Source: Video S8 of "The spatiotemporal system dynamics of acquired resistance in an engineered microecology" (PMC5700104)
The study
The authors engineer two non-motile E. coli strains. The killer constantly secretes the diffusible signal AHL; in the prey, AHL bound to LuxR switches on lysis protein E. Arabinose and IPTG induce LuxR. They follow growth of both on rich agar plates over time.

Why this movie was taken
It re-tests prey taken from a colony that had grown on an earlier killer plate and whose plasmid carries an IS10 transposase insertion in the protein E gene. Prey was spread uniformly over an LB plate and killer was dotted at the centre. Which of two such isolates is used, and whether arabinose and IPTG are present, is not certain from the text. One whole plate (probably 8.5 cm across) is imaged at 37 °C on a flatbed photo scanner, one frame per hour, 0 to 100 hr (printed clock). Fluorescence is not imaged; growth appears as a change in brightness. Any red tint may be a computed overlay of the rate of brightness change, described for other videos; unsure here.

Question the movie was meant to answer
How does this prey grow across the plate, near and far from the killer, over time?

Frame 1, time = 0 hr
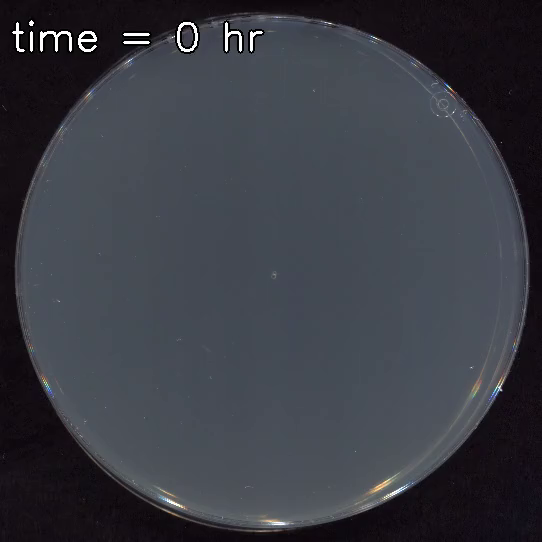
Two non-motile *E. coli* strains share this plate: a killer, dotted at the centre, and prey, spread over the whole surface. The killer constantly makes AHL, which crosses membranes and diffuses outward through the agar, so prey nearest the centre should meet the signal earliest and at the highest dose. In the original prey, AHL binds LuxR and the complex switches on protein E; in other work, E blocks MraY, a membrane enzyme that makes a peptidoglycan precursor [PMC11812184], so growing cells burst as they try to divide. Such prey should therefore fail near the killer and thrive beyond the signal's reach. This isolate, however, carries an IS10 insertion in the E gene. It may still sense AHL, but it probably makes no working lysis protein, so the test is whether its lawn now grows right up to the killer or still leaves a cleared zone.

At 0 hr neither population has grown enough to see: there is no lawn and no halo, as expected for sparse cells that scatter too little light. The agar is already slightly darker at the centre than toward the margin. With no visible cells, this must come from lighting or agar depth, so density near the killer has to be judged as a gain over this starting state. The tiny mark at the centre lies where the killer was dotted, but could equally be a moulding mark in the dish, so it is not yet evidence of a killer colony.

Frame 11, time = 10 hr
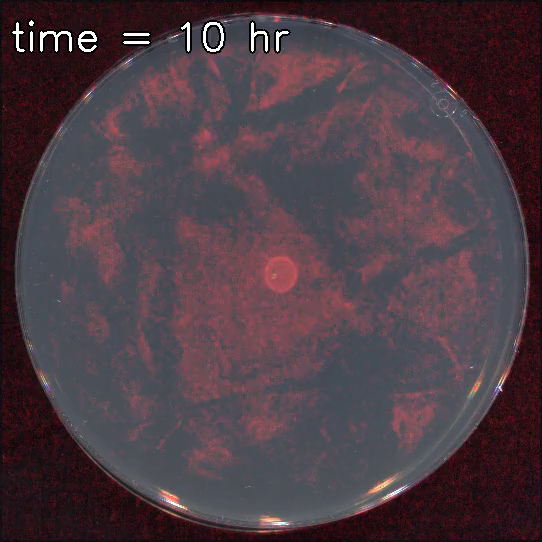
The killer gets ahead first, then the prey begins to grow all over the plate, including right beside it. The killer spot is faint at 5 hr, clear by 7 hr, and stays about 6 mm wide: non-motile cells are thickening within the footprint of the drop, probably early because they were deposited densely. The sparser prey becomes detectable only between 8 and 10 hr. The overlay probably marks where brightness is rising, so unmarked areas need not be empty of cells.

The prey's patches have streaky, straight-edged borders and are not ringed around the killer, which suggests uneven spreading rather than an AHL gradient. AHL has probably diffused about a centimetre by now, yet growth reaches the killer's edge with no halo. That fits a disabled E gene, but is not proof: signal may still be low, lysis may come later, and induction is uncertain.

The original central mark persists unchanged, off-centre inside the spot, so it was probably in the dish, not killer growth.

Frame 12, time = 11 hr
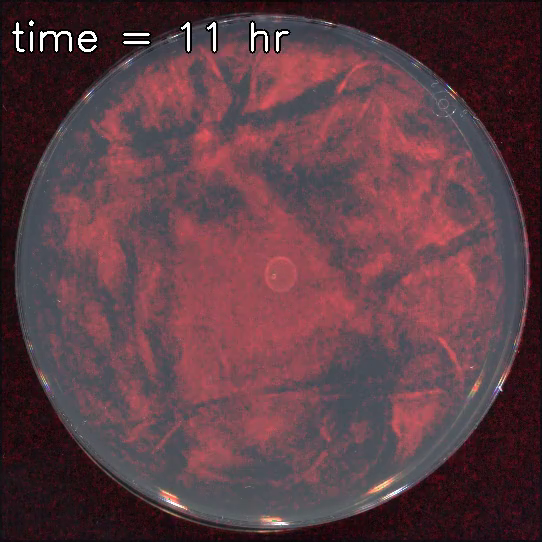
The prey is multiplying across nearly the whole plate, probably in rapid exponential growth. Within an hour its scattered patches have intensified and largely joined up, including in much of the gap just beyond the killer. Non-motile cells cannot cross such gaps this fast, so these are probably resident cells that were seeded more thinly and are only now dense enough to scatter detectable light. At a doubling time of 20-30 min (typical for *E. coli* in rich medium at 37 °C), an hour's lag needs only a four- to eightfold lower starting density. The remaining dark streaks keep their straight edges, supporting uneven spreading.

The killer keeps its width and goes on thickening, gaining about as much brightness in this hour as in earlier ones. It stands out less only because the prey around it now brightens almost as fast. A pace that is steady rather than doubling suggests a crowded population in which only some of the cells can grow.

Prey around the killer forms one of the most continuous areas of growth, still with no halo. Lysis is not holding it back here, which strengthens the case for a disabled E gene, though weak induction remains possible.

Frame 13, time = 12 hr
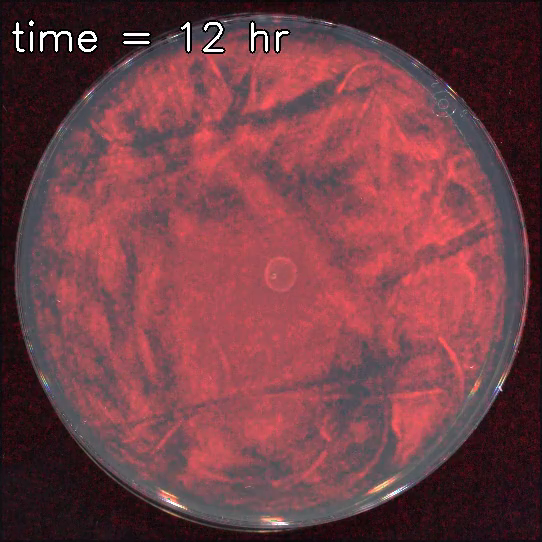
The prey is still multiplying over nearly the whole plate, both beside the killer and far from it. Within the hour the lawn gains almost the same brightness at about 1 cm from the killer as at 2-3 cm. Outer patches and the thinly seeded streaks between them look as if they are catching up because they started later, by roughly half an hour to an hour, and their overlay signal is still climbing steeply. The deepest streaks lag in the same places, so initial seeding still sets much of the pattern.

Around the killer the prey is continuous up to the spot's edge and its overlay signal has also risen, though less than farther out. The overlay follows brightening over the last few hours, so prey that started early is simply nearer its ceiling there. This prey has neither stopped nor visibly died, and nothing in this hour points to an AHL burden or to competition with the killer. With no cleared halo, there is still no sign of strong lysis.

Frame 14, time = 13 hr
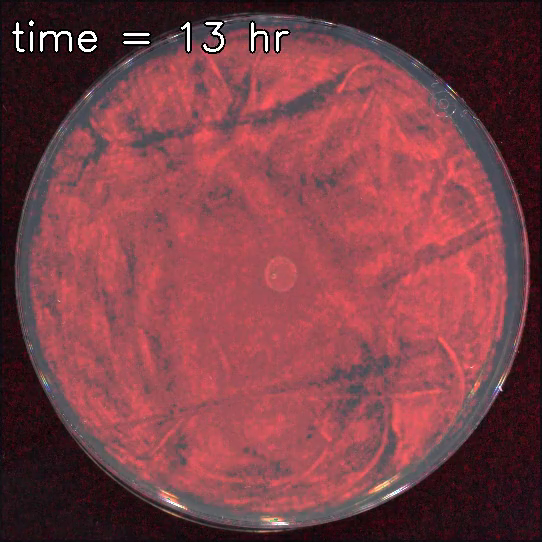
The prey lawn is closing over the last thinly seeded agar, while patches that grew earlier are beginning to slow. Much of the outer lawn has become nearly continuous, and the broad gaps beyond the killer have broken up into ragged clusters of small dark islands. This is the pattern expected if sparse resident cells form microcolonies that thicken and merge. Only the most thinly seeded streaks and the outermost rim still lack detectable growth.

The lawn around the killer holds its overlay level but gains less brightness than in the previous hour, and some early patches about 3 cm away have dulled toward it. This suggests that prey that established early slows as local nutrients fall. AHL would probably still be dilute that far out, so a slowdown shared by early patches near and far favours nutrients over signal, although a mild burden near the killer remains possible.

The killer spot keeps its width, and prey still reaches its edge without a halo, so there is no visible sign of strong lysis.

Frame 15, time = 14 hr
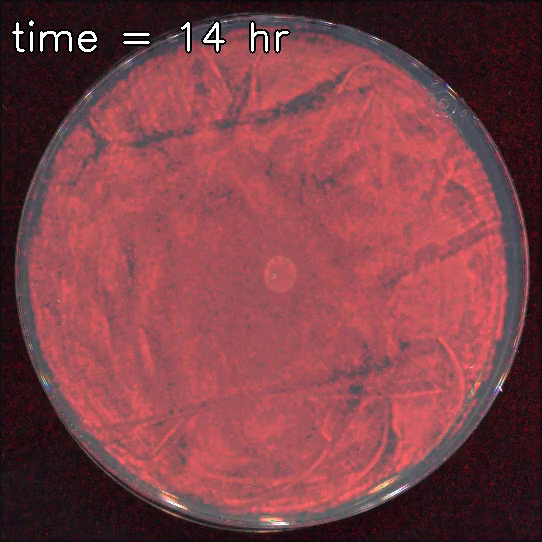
The prey lawn is now almost closed, and growth is passing from filling gaps to a slower, more even thickening. In the last hour the ragged gaps beyond the killer have shrunk to a few small islands, as late-starting microcolonies become detectable and merge. The long, deepest streaks and the outer rim have barely changed, so these areas probably received very few cells, or none.

The prey around the killer has begun to slow ahead of the rest. Its overlay signal has fallen by about a tenth within the hour, while the outer lawn as a whole holds its level and only its brightest, earliest patches have softened. Since the prey near the killer was among the first to become visible, an earlier start and earlier local nutrient depletion would explain this, but the position also suits the killer's AHL or its demand for food.

Faint dark specks have appeared in the formerly continuous prey around the killer. They may mark spots where brightening has nearly stopped, but they are close to noise and do not show lysis. Prey still reaches the killer's edge without a halo, and the killer spot has not widened.

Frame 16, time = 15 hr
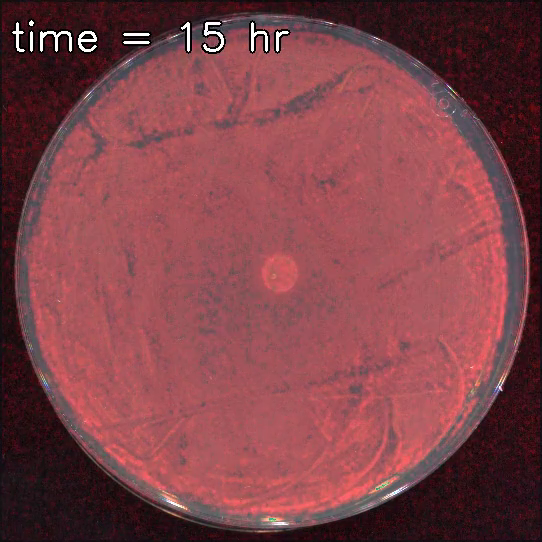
The prey lawn is slowing across most of the plate. The strong overlay signal of the outer lawn has sunk to an even, duller level within the hour, staying highest in prey near the bare rim. If the overlay reports growth rate, this fits nutrient depletion, with unseeded agar at the edge probably still feeding its neighbours.

The specks beside the killer, which I called close to noise, have multiplied and now cluster within about 1-1.5 cm of it, mostly on one side. They probably mark prey whose brightening has nearly stopped. The position would suit AHL burden or competition with the killer, but the lopsidedness favours local seeding history, because it is the side where prey appeared first. They form no cleared halo, so lysis is not shown.

The killer, which has thickened steadily throughout, now stands out again as the prey around it slows. Its edge has moved out by about 0.15 mm in the hour. In other work non-motile *E. coli* colonies spread at roughly 0.05 mm per hour [PMC6411370], so bordering prey thickening on the killer's margin may contribute.

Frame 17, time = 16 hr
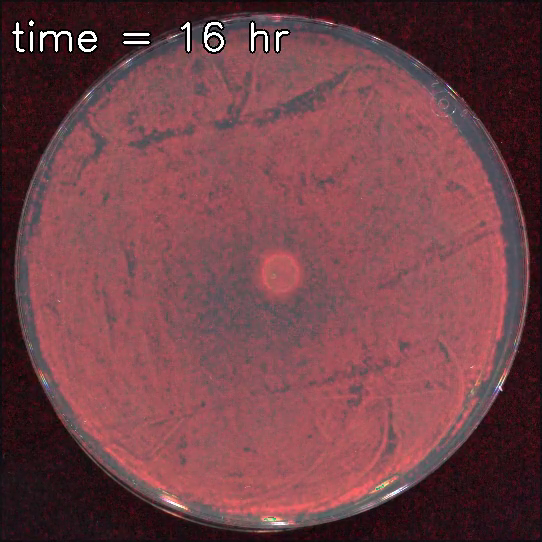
The prey around the killer has almost stopped thickening, while the killer keeps growing, fastest near its edge. The scattered specks of the last hour have merged into a dull zone reaching about 1.5 cm from the killer on one side and less on the other, and touching nearly its whole circumference. The zone is deepest on the side where prey first became visible at 10 hr, so an early start and early nutrient exhaustion explain much of it. Position matters too: prey that started equally early farther out is still gaining. Competition with the killer or an AHL-induced burden could add this, but in another movie of this study, prey lawn grown with no killer also stalls in the middle of the plate first and at the rim last (Video S3). What is seen is stalled growth; it does not show whether cells are being lost.

The killer's interior has lost some overlay signal but still brightens, leaving a stronger rim with a soft fringe just outside. Its central cells are probably more limited by food than edge cells, which still draw nutrients from fresh agar. Bordering prey could add to the fringe, perhaps feeding on killer by-products.

Farther out, the prey lawn is mottled and still slowly thickening, strongest beside the bare rim, consistent with nutrient limitation.

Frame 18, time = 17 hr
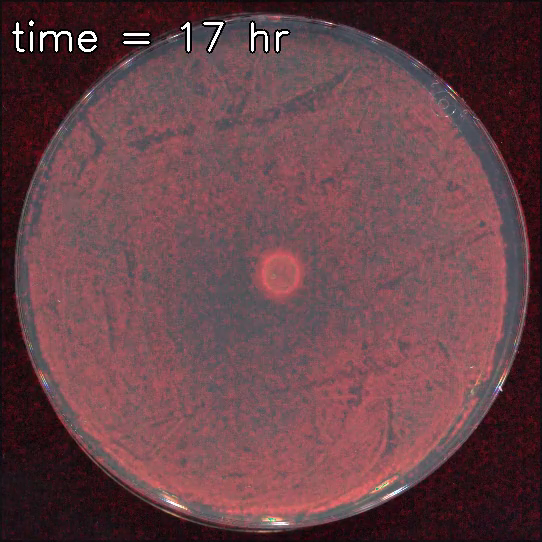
The prey is approaching stationary phase over most of the plate, with the stall most advanced around the killer. Within the hour the outer lawn's fairly even overlay signal has broken into a fine mottle. If the overlay reports brightening rate, growth is stopping patch by patch, probably as local nutrients run out. Prey beside much of the bare rim keeps the strongest signal, consistent with feeding from unseeded agar. Several thinly seeded streaks now stand out less, mainly because their neighbours have slowed.

The stalled zone around the killer has become more continuous and reaches nearly 2 cm on its broader side. Its outward spread fits a killer-linked influence, but diffusing AHL and nutrient competition would look alike here.

Meanwhile the killer's rim and outer fringe have strengthened while its interior stays dull. Growth there, beside stalled prey, argues against simple exhaustion of one shared nutrient; edge cells may be using by-products or material leaked from prey. There is still no clear halo, so prey lysis is not shown.

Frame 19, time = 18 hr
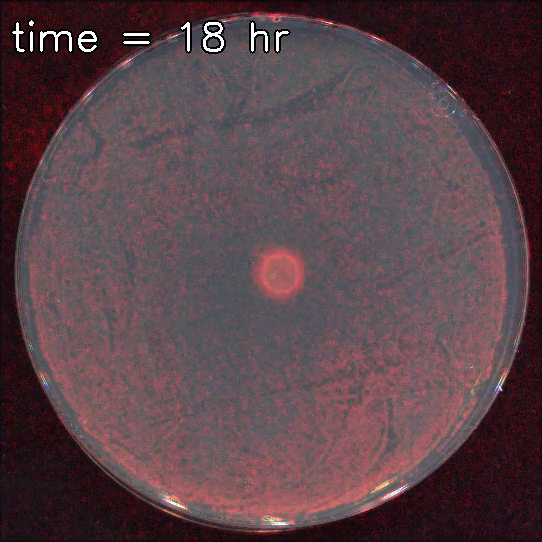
The prey is now entering stationary phase across most of the plate. Within an hour the overlay has faded broadly between the killer and the plate edge, leaving scattered islands of residual signal; if it reports brightening rate, most prey has nearly stopped thickening. The dulled lawn still looks paler than the bare rim, so its cells have stalled rather than disappeared. The stalled zone around the killer is losing its boundary as the outer lawn joins it, which favours plate-wide nutrient exhaustion that simply began earlier there, perhaps hastened by the killer.

Prey along the rim on one side of the plate has also dulled, while the opposite side remains strongest. Unseeded agar therefore cannot be the whole explanation I gave for late edge growth; uneven agar depth or seeding may contribute.

The killer is the one population still clearly gaining, over its whole disc and fastest at its margin. Its edge has moved out by about 0.4 mm since 14 hr, and a soft fringe overlies prey beyond it. This is about twice the usual spreading speed of a non-motile colony [PMC6411370], so bordering prey has probably thickened too, perhaps on local by-products. No cleared halo separates them.

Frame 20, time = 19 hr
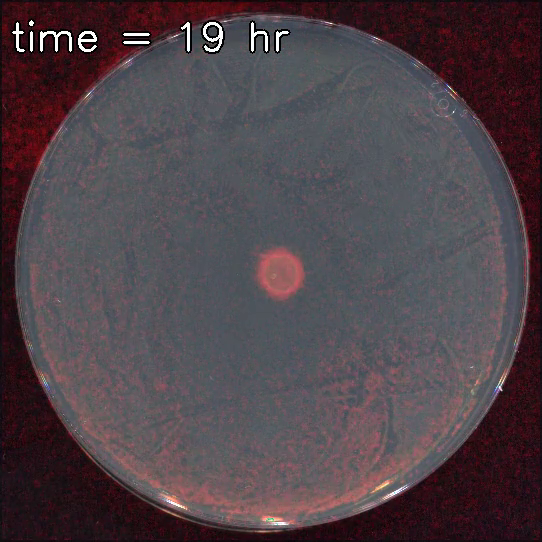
The prey has now stopped thickening over most of the plate, consistent with stationary phase reached on exhausted agar. Within the hour the overlay has drained from most of the lawn, so if it reports brightening rate, only scattered prey is still gaining. The holdouts cluster around thinly seeded streaks and along one side of the rim, which fits late-starting cells with some nutrient left from sparsely used agar.

With the overlay nearly gone, the centre of the plate looks somewhat darker than the outer lawn, but it was darker by about as much before any growth. Measured as a gain since 0 hr, prey near the killer has brightened within a few per cent of prey far from it. It therefore started and stopped earlier but reached much the same density, which leaves little room for a strong AHL burden or residual lysis. No loss of cells is visible.

The killer is still growing over its whole disc, and its soft fringe has tightened into a sharper band. Just outside the killer's edge, within about 1-2 mm, the lawn is now denser than elsewhere; bordering prey there probably had a brief extra supply of by-products.

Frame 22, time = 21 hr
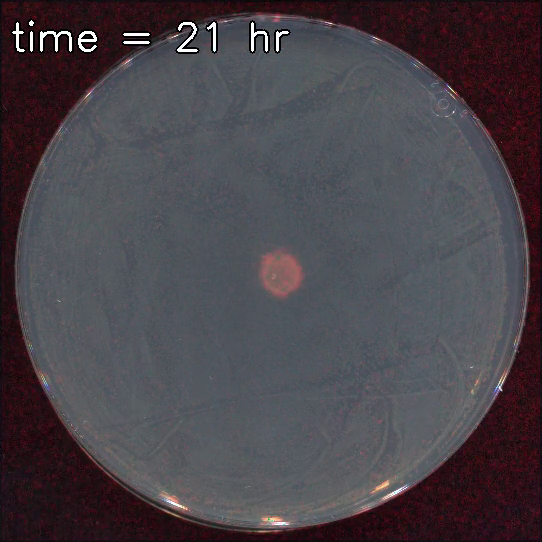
The prey has now stopped growing almost everywhere, while the killer keeps thickening more slowly. If the overlay reports brightening rate, the last growing prey, along one side of the rim and around the thinly seeded streaks, mostly stalled within the first of these two hours, leaving scattered specks. Late starters probably ran out of nutrients that their denser neighbours had drawn away through the agar. The deepest streaks stay largely dark, with a few isolated pale dots that are probably prey colonies: too few resident cells landed there to close the gap, and non-motile neighbours cannot move in.

The killer's bright rim has faded to nearly the level of its interior, so edge growth no longer outruns growth in the middle. The whole disc still gains brightness, at about half its rate of the early teens of hours, and its width holds. Its cells are probably living on what still diffuses in from the agar.

The lawn reaches the killer with no cleared halo, at about the same gain in brightness as the outer lawn. Because protein E kills growing cells, the lack of lysis from here on says little about the gene; the earlier growth beside the killer is the stronger evidence for resistance.

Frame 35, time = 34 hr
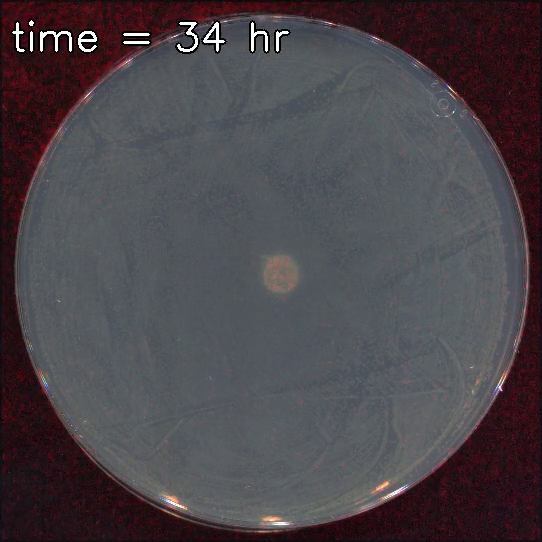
The prey stays in stationary phase through these 13 hours, but the killer goes on thickening. The killer's overlay signal falls mostly by about 28 hr and then holds weakly, yet its disc brightens steadily: its gain since 0 hr rises by about a third, while bare agar at the rim hardly changes. The disc does not widen, remaining about 6 mm across with a faint paler fringe, so this is probably new layers of cells being added from below, perhaps with some pigment or drying. In other colonies, too, nutrient penetration governs growth in height [PMC6411370]. By-products of the starved prey may help feed it.

The lawn keeps its density pattern, with no new clearing. AHL has probably spread further, but growth-arrested prey would resist protein E anyway, so this persistence adds little evidence about the gene. Brief overlay changes near the rim also occur outside the dish, so they are not growth.

Small pale dots stand out in the deepest streak, probably isolated prey colonies that grew there without closing the gap.

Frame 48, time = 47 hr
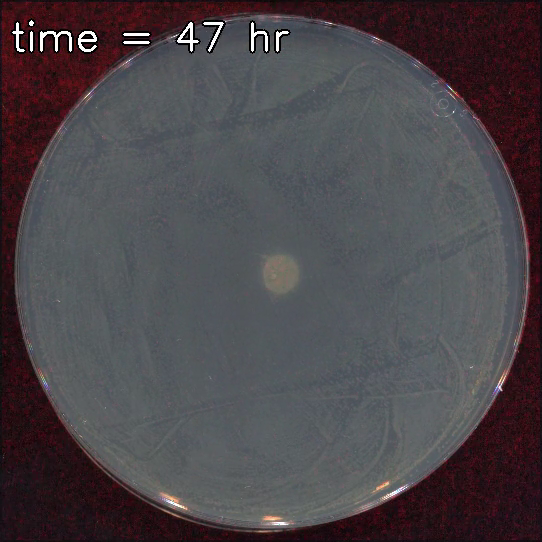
The killer keeps thickening slowly while the prey stays arrested. The killer's overlay signal thins by 40 hr and is almost gone by 43 hr, but its disc continues to brighten without a break, its gain since 0 hr rising by about another sixth over these 13 hours. The rise is slower than before, so the overlay probably fades because the hourly change has become too small to mark, not because growth ended. The disc stays about 6 mm wide with its faint fringe, so any new cells are piling up rather than spreading; by-products and lysed prey or killer cells could feed them.

The prey lawn brightens no more than bare agar at the rim does. It neither clears nor fills in around the killer, and the thinly seeded streaks stay open, as expected for non-motile cells without nutrients to regrow. Unchanged brightness cannot tell living from dead cells, and any AHL still present would meet arrested prey, so this stability adds little to the evidence for a disabled E gene.

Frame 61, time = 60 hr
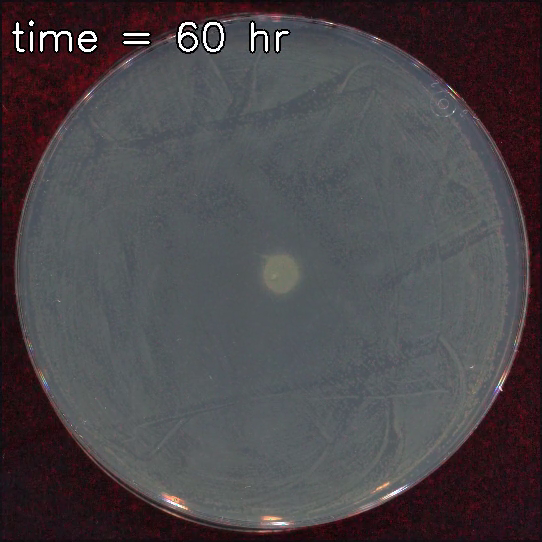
The prey remains in growth arrest, while the killer goes on thickening very slowly. The killer's overlay flickers weakly and is absent by 58-60 hr, yet its disc is measurably brighter than at 47 hr, by more than the slight brightening of bare agar. Its width does not increase, so its cells have not spread, as expected for a non-motile colony hemmed in by spent, prey-covered agar. Slow pigmentation or drying could account for part of the change.

The prey lawn keeps its pattern, including the open, thinly seeded streaks, and brightens no more than bare agar. Pale dots in several streaks look slightly more distinct, and a few isolated prey colonies may still be thickening slowly where there are fewer competitors, but the difference is close to image noise. No resistant or recovering prey colony rises out of the lawn beside the killer, which fits a lawn limited by nutrients rather than one recovering from lysis. Stable brightness still cannot show how many cells are alive.

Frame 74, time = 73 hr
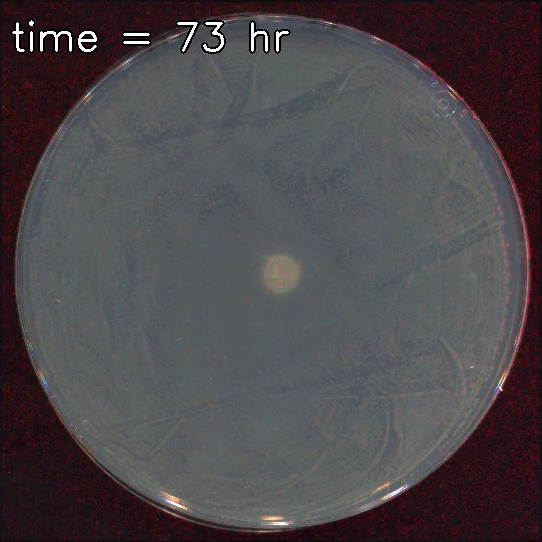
The prey remains in growth arrest. Its lawn keeps the same density pattern, including the open, thinly seeded streaks, and neither clears nor thickens around the killer. This is what non-motile cells on spent agar should do, and no late lysis or resistant overgrowth appears.

The killer continues its slow rise in brightness, with no change in width. At 73 hr its disc shows a weak, blotchy overlay signal, but the disc's own brightness does not jump at that hour; it is only part of the same gradual climb. The signal appears at the same time on the dish wall and nearby streak edges, so a slight plate or scanner shift has probably pushed a slow change over the overlay's threshold. It is therefore not a sudden revival. The gradual climb itself may mean survivors growing on material from dead neighbours, as starved *E. coli* do in liquid culture [PMC10079935], or slow pigmentation and drying of the colony.

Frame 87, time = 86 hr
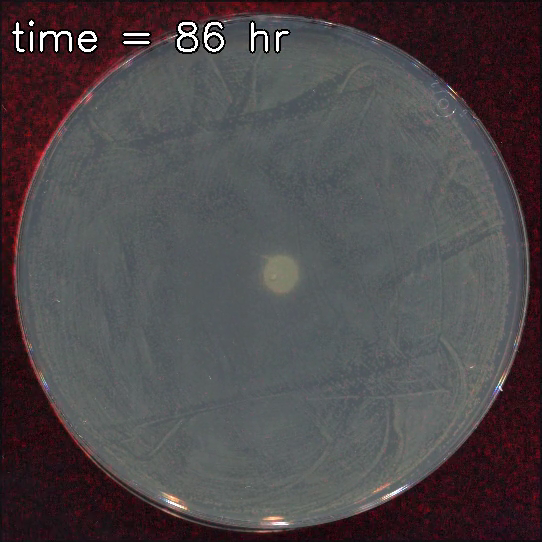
The prey remains in growth arrest and the killer still brightens very slowly. The killer's blotchy overlay of 73 hr is gone by 75 hr, and only a trace returns on one edge at 80 hr, when the dish wall also lights up, so neither is a burst of regrowth. Beneath these flickers the disc climbs gradually through the whole interval, by more than bare agar does, with an even surface and unchanged width. A few cells feeding on dead neighbours could add mass at this pace; deepening pigment or drying could mimic it.

The prey lawn keeps its open streaks and its pattern around the killer, with no clearing, infilling or resistant overgrowth, as expected for non-motile cells on spent agar. The strongest overlay change at 86 hr lies on the dish wall and beyond it, where no cells grow. The evidence for resistance still rests on the prey's early growth up to the killer's edge.

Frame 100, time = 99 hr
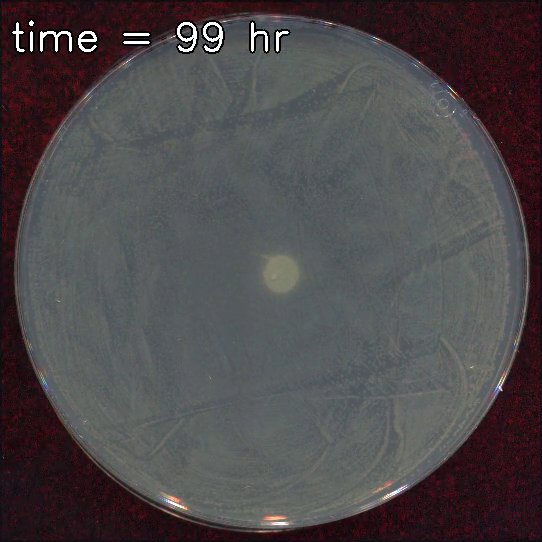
The killer's long, slow thickening finally levels off, and the prey stays arrested. Over these 13 hours the killer brightens scarcely more than bare agar, where earlier intervals showed a clear excess, and it keeps its width and even surface. Its cells have probably run out of usable material, though brightness cannot reveal survival or slow turnover. The strongest overlay signal flares at 88-90 hr on the dish wall and the empty background beside it, then fades, so it is not growth.

The final lawn mostly records what happened in the first day: prey grew up to the killer's edge and stalled earliest around it, but left no cleared zone. The plate's centre still looks darker, as it did before any growth; the gain in brightness is about the same near the killer as far from it, and somewhat higher within about 2 mm of its edge. This fits IS10 having disabled the E gene. Uncertain induction, and no sensitive prey on this plate for comparison, keep the resistance reading provisional.

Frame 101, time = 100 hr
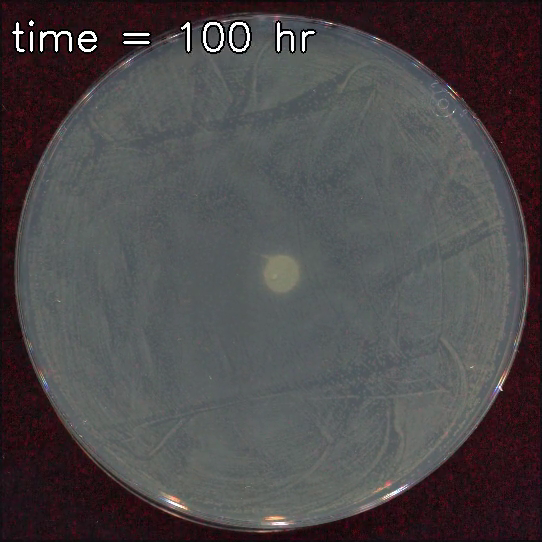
Both populations are now at a standstill, and nothing the cells did is visible in this last hour. The killer keeps its width, even surface and brightness, and the prey lawn keeps its open streaks and its pattern around the killer. The largest difference is a slight fading of the overlay in the empty background beyond the dish, where there are no cells. This is what non-motile cells on spent agar should do, though an hour of stable brightness cannot separate living from dead cells.

The movie's answer therefore stays as it was: this prey grew both far from the killer and up to its edge, starting and stopping slightly earlier nearby but reaching about the same density. That fits a protein E gene disabled by IS10, but remains provisional because induction is uncertain and no sensitive prey grows here for comparison.

